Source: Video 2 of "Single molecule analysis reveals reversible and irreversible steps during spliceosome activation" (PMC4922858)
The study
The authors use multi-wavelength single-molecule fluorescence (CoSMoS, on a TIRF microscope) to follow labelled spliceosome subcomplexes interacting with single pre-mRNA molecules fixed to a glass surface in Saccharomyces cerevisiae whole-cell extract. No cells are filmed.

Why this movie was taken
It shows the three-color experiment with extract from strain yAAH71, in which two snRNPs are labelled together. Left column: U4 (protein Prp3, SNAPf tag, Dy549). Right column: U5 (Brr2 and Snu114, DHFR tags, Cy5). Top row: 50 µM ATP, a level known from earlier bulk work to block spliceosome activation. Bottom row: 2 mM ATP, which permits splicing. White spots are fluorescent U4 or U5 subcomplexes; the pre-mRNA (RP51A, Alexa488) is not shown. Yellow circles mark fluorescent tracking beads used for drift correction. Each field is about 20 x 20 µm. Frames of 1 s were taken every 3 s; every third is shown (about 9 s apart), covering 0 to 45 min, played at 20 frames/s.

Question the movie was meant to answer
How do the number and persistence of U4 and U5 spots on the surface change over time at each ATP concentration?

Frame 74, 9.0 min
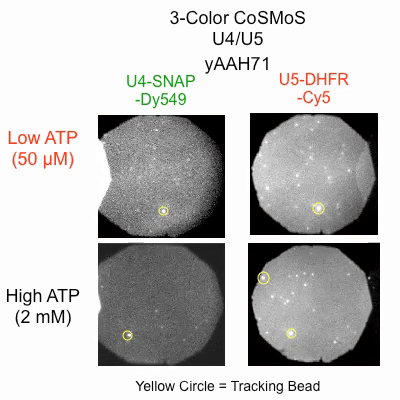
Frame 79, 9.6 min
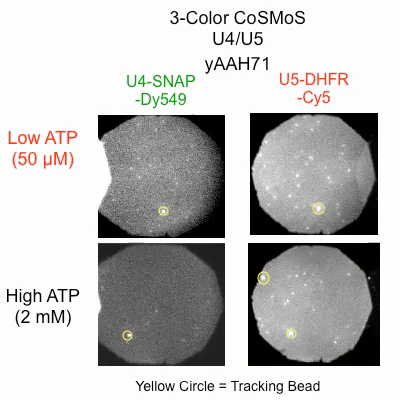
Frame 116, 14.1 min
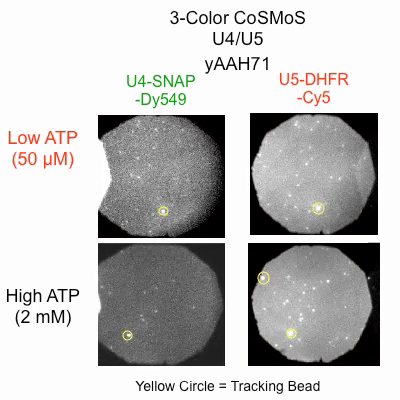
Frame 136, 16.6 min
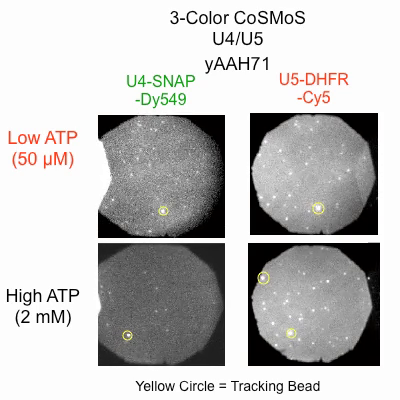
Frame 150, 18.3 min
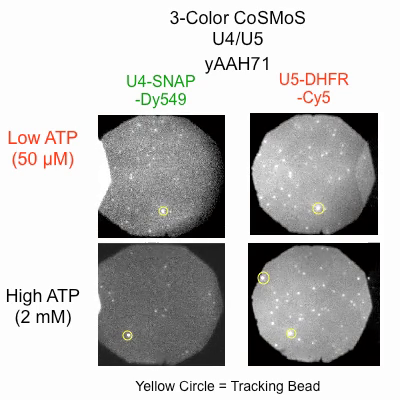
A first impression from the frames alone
The same sites take and lose whole tri-snRNPs many times. Seen: one position left of centre gains and loses U4 and U5 together at least six times between about 7 and 34 min, and the lower-left site loses one pair, gains another within a minute and loses that too. The notes count 43 of 78 joint arrivals at reused sites against about 7 expected by chance. Simultaneous switching of two dyes argues against blinking. Inference: the U1/U2-marked pre-mRNA survives tri-snRNP loss and is reused, so failed attempts need not restart assembly. Sticky surface sites could mimic this because the pre-mRNA is hidden.

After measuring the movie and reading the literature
Single RNAs take and lose splicing modules repeatedly
At low ATP, about half of the active spots (22 of 42 in one field) gain a joint U4-plus-U5 splicing module more than once, which is real but is already shown and discussed in the source paper.

What the movie cannot test comes first: the pre-mRNA is hidden, U1 and U2 are unlabelled, and there is no RNA-free or mutant movie. It can show whether U4 and U5 come and go together at the same places.

They do. Splicing machinery assembles in modules, and U4 and U5 should arrive together in the U4/U6.U5 tri-snRNP. With duplicate frames removed and the colours registered, the low-ATP field has 86 joint arrivals. After drift correction they fall on 42 sites; 22 are used at least twice and 12 at least three times, against 2.0 and 0.1 expected. Because that drift was chosen to maximise clustering, the uncorrected result matters: 59 of 86 at reused sites, against 5-7. Counting only visits that both begin and end jointly, 12 of 25 sites repeat. The named site has six joint arrivals between 6.8 and 30.8 min, two with weak joint losses. 'Many times' therefore fits a minority of sites; 20 of 42 were seen once.

Some measurements went the other way. Joint departure was found in 48 of 82, below the paper's 76%; 58 of 144 U5 arrivals lacked detectable U4, and U4 and U5 step sizes correlate weakly at 50 uM. U4 noise and 9 s sampling may account for these, but I did not prove it. Unsynchronised arrivals and baseline U5 between visits argue against focus or lamp changes and missed detections. Place reuse repeats for U4 in Video 1, one of one opened, and at 2 mM, where complete repeat visits are fewer (3 of 30 sites).

The best account is separate tri-snRNPs binding one tethered pre-mRNA in turn. The paper's pre-mRNA-free positions almost never showed simultaneous arrivals, which makes sticky glass unlikely. The reader's further inference, that U1/U2 remain between visits, is untested: the authors did not image them here and infer a partly assembled complex from 2 mM rebinding times.

The finding is in the source paper. Fig 3C and 3-S2 plot repeated joint visits at 50 uM, Fig 6 and 6-S1 count and time them at 2 mM, and the abstract states repeated reassociation. Only 50 uM refill times are left over; my twofold difference has an interval reaching 1. I score it as real, correctly seen and already reported.

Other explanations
1. Sticky glass (about 3%): cannot be tested in this movie; the paper's pre-mRNA-free positions speak against it.
2. Blinking or bleaching of one staying complex (about 2%): needs U4 and U5 dyes to switch together, and U5 carries two Cy5. U5-only gaps inside a visit may be blinking.
3. Colour bleed-through from U5 into U4 (about 1%): would make U4 track U5 size. Step sizes are uncorrelated at 2 mM (rho 0.00), weakly correlated at 50 uM (rho 0.22); many U4 signals end before U5, and U4-only spells occur at the named site.
4. Focus or lamp flicker (under 1%): arrivals are not synchronised.
5. Neighbouring pre-mRNAs merged: affects some sites, as the left-centre positions are 2-3 px apart, but the site counts at 1.0 and 1.6 px are identical after drift correction.
6. U1/U2 leave too and the complex reassembles fast: not excluded by the movie or the paper.

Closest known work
PMC4922858 (source paper, opened): the nearest, and the same phenomenon in the same movie, with the pre-mRNA channel, control positions and rebinding times. Left over: only a 50 uM rebinding-time estimate, which the paper gives at 2 mM alone.
Not opened, abstracts seen only: PMC4935976 (human pre-B complex with loosely bound tri-snRNP, bulk work); PMC5779234 (yeast E complex single-molecule dynamics); PMC6035042 (human pre-spliceosome single molecules). These share reversible or loose binding, not tri-snRNP revisits.
Hoskins 2011 and Shcherbakova 2013, cited by the source for reversibility and intron dependence, were not found in the open search and not opened.

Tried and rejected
A single-shift colour registration correlated weakly; replaced by affine fits, and the first high-ATP fit, which disagreed with the bead, was redone. Block correlation gave zero drift; spot tracking gave about 0.5 px, also too low; scanning linear drift gave 182 close arrival pairs against 53 uncorrected at 50 uM. That scan chooses the drift that maximises clustering, so it favours reuse; the uncorrected counts, given beside it, already exceed chance. First-arrival median 16.2 min against refill median 3.3 min is not used as evidence, because gaps are censored and unvisited RNAs are unseen. Of the three shortest refill gaps, two followed no clear U4 loss. Video 1 was decoded at every third frame.

